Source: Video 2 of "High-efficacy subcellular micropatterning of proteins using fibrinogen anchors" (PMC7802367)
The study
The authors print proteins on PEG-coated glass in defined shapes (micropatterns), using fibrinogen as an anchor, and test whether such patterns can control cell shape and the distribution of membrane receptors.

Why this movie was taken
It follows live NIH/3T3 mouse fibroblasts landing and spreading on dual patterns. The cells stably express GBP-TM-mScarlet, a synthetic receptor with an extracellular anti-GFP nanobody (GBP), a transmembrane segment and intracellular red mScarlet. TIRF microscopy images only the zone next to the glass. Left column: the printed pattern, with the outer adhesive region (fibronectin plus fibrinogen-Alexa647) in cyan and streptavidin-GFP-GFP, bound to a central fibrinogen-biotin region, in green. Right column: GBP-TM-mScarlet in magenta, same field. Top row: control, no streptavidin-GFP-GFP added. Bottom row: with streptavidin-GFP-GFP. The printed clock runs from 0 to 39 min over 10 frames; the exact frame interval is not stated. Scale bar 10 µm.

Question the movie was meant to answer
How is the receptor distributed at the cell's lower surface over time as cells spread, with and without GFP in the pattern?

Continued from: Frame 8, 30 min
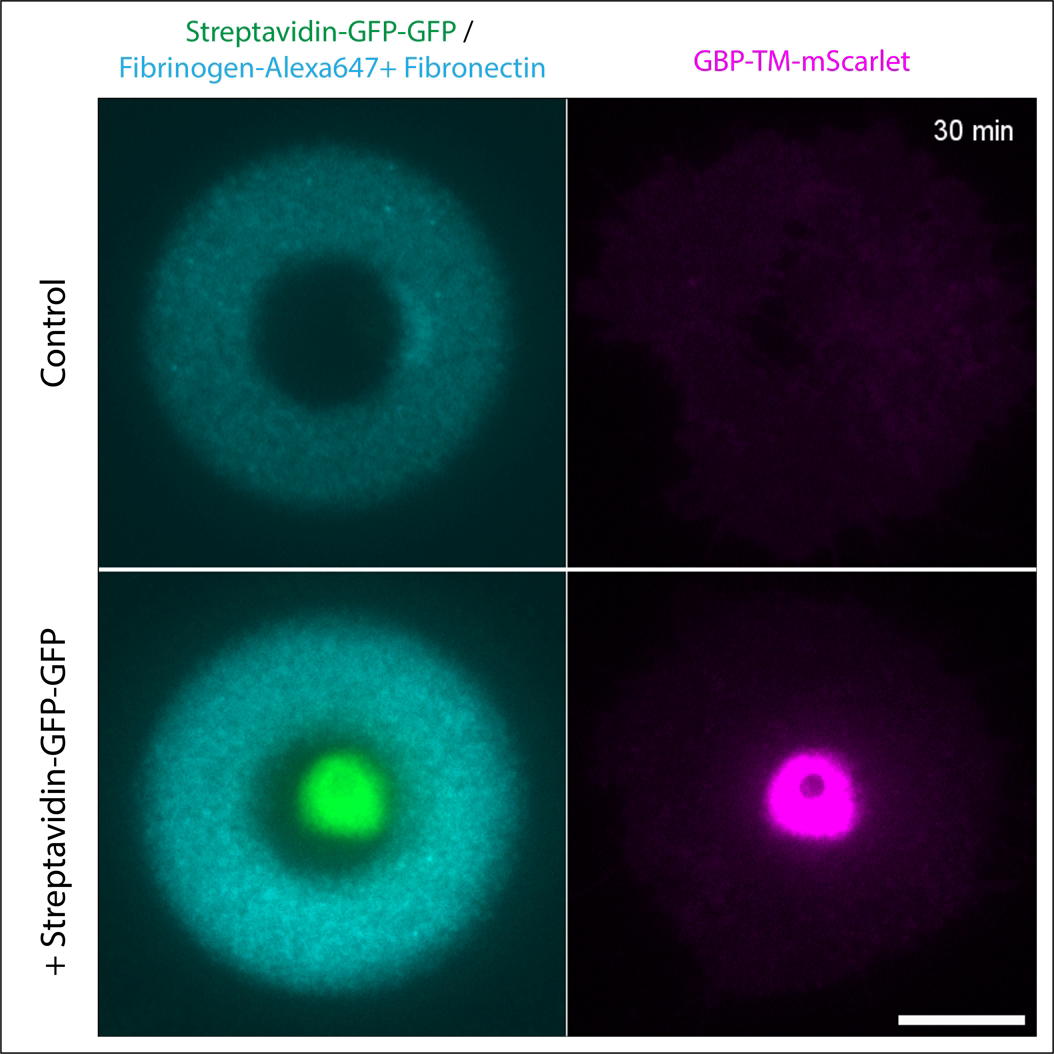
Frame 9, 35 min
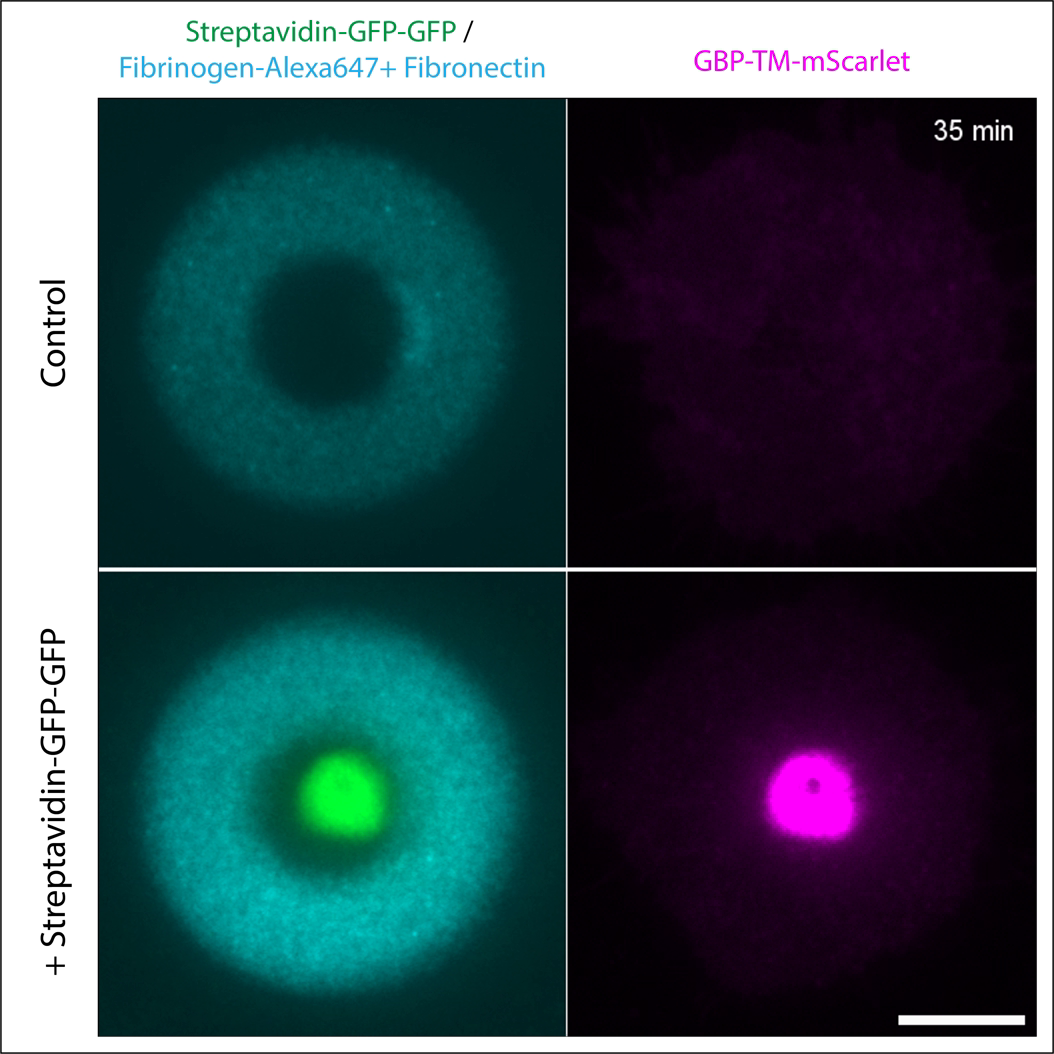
In the GFP condition, GBP-TM-mScarlet has nearly finished filling the spot. The dim centre has shrunk evenly from about 1.9 to 1.1 µm across, leaving roughly a third of its area. The front has kept its pace, and the newly filled area is similar to that of the last interval. This weakens the suggestion that the free receptor pool is running out, since trapping continues although the cell's outline barely changes. Receptor probably still arrives by diffusion from membrane outside the contact, though zippering remains possible. The filled zone is at maximum display brightness, so further binding there would be hidden.

The control fibroblast now conforms better to its ring. It has advanced about 3 µm into the uncovered fibronectin and closed the gaps over the hole, while parts overshooting onto PEG have drawn back, leaving thin processes that are probably retraction fibres. Its receptor stays faint and mottled across ring and hole alike, so bridging the hole gathers no receptor without GFP.

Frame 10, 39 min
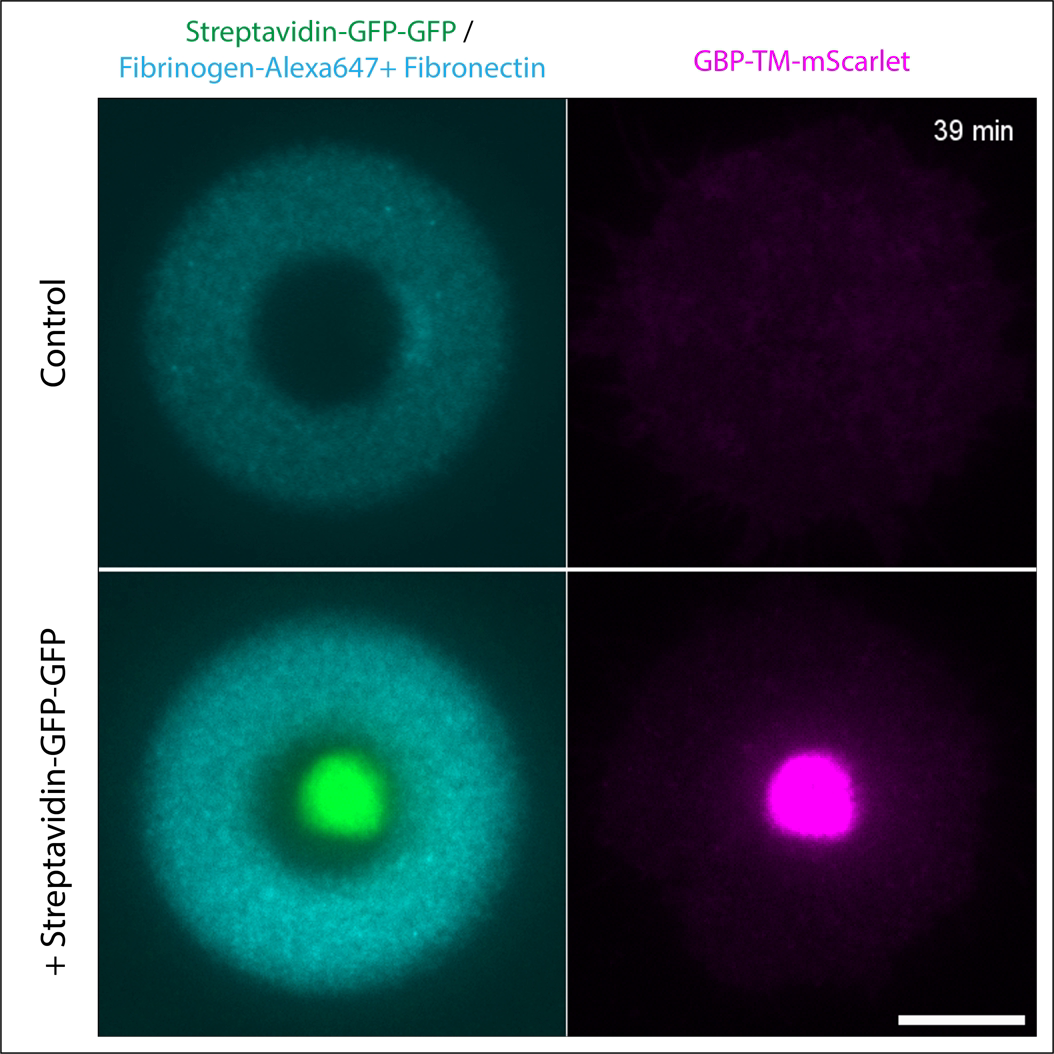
The receptor-filled zone has closed over the GFP: the last dim centre, about 1.1 µm across at 35 min, is gone, and GBP-TM-mScarlet now covers the whole roughly 7 µm spot. The front reached the middle at least as fast as before, so receptor supply did not run out before the spot was covered. The zone's outer border has hardly moved, which fits receptors held by immobilised GFP rather than clustering with one another and spreading outward. Dim receptor persists over the fibronectin at almost the same level as at 35 min, so the cell probably still has an unbound pool. Because the display is saturated, full coverage does not show that every GFP is occupied. The brightening of the centre before the front arrived favours supply-limited binding under membrane already close to the glass, but without a membrane marker zippering cannot be excluded.

The control fibroblast now covers essentially the whole ring. Membrane beyond one border draws back between tapered points, probably still anchored to the surface, while other parts of the margin push outward, so the cell is roughly circular but still overhangs the ring by a few micrometres. Its receptor remains faint and mottled across ring and hole. Thus the adhesive ring guides both cells' shape, less tightly in the control, while receptor accumulates only where GFP is present.

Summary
Two surface cues act on each fibroblast. The fibronectin ring supports adhesion and probably integrin-based spreading, while immobilised GFP captures GBP-TM-mScarlet through its extracellular nanobody. In the GFP condition, the cell entered from the ring's outer border, advanced along the fibronectin by 4 min and reached the GFP rim by 8 min, where receptor appeared in bright streaks. These became a crescent by 13 min and a closed ring by 17 min. The filled zone then closed inward at a nearly steady pace, about 0.1 µm/min on each side, its dim centre shrinking from about 4.1 to 1.1 µm between 17 and 35 min and gone by 39 min. The centre itself brightened before the front arrived. Receptor over fibronectin stayed dim and, far from the spot, fell by about a quarter between 13 and 39 min, as expected if captured receptor is drawn from a shared pool. The zone hardly spread outward, as expected if immobile ligand holds it. Between 13 and 30 min this cell also withdrew most of the foothold beyond the ring where it had landed.

The control cell started later, making a faint contact at 8 min. It spread as separate lobes that fused by 30 min and covered the ring by 39 min, still overhanging it by a few micrometres. Its receptor stayed faint across ring and hole.

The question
Without GFP, the receptor is faint, finely mottled and spread across the whole contact, and by 35 to 39 min it is about equally bright over the ring and in membrane bridging the hole. With GFP, it concentrates on the printed spot, starting at the rim (8 min), closing inward (22 and 30 min) and covering the spot by 39 min, while the rest of the footprint stays about as dim as the control's. On this display the spot is at least some tenfold brighter than membrane over fibronectin, a lower limit because it is saturated. The movie answers the distribution question clearly for these two cells. Because the control spread later, its 30 to 39 min frames make the fairest comparison. How receptors arrive is answered only partly: saturated display hides late accumulation, no independent membrane marker is shown, and one cell per condition says nothing about variability.

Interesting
1. Receptor fills the spot as a sharp inward front. Incoming receptors may bind the first free GFP, or membrane may zipper down from the rim. The mottled centre, about three times brighter than the fibronectin footprint at 17 min and brightening since, favours membrane already in contact, though glare adds to it. In the paper's companion movie of GFP-Notch on a DLL4 spot, receptor brightens throughout the covered spot with no such front, so the front is not simply how membrane closes over a central spot; cell type and ligand differ there. I am sure of the front, not its cause. An independent membrane dye would show whether the centre is already in contact. Varying GFP density or receptor expression should change the front speed if supply limits it, and FRAP would test receptor exchange.

2. First capture occurs in narrow streaks (8 min). Filopodia or membrane folds may touch GFP before a flat sheet does. The streaks are clear; their identity is a guess. Faster TIRF with labelled actin, plus Arp2/3 or formin inhibition, would test it.

3. Both cells trim membrane lying on PEG. The GFP cell gives up its first foothold (13 to 30 min), and the control overshoots the ring by 30 min, then partly draws back by 39 min, leaving tapered processes. Protrusions may reach over PEG, fail to adhere and be pulled in by myosin. The retraction is clear, the mechanism uncertain. Labelled paxillin and blebbistatin, across many cells, would test it.

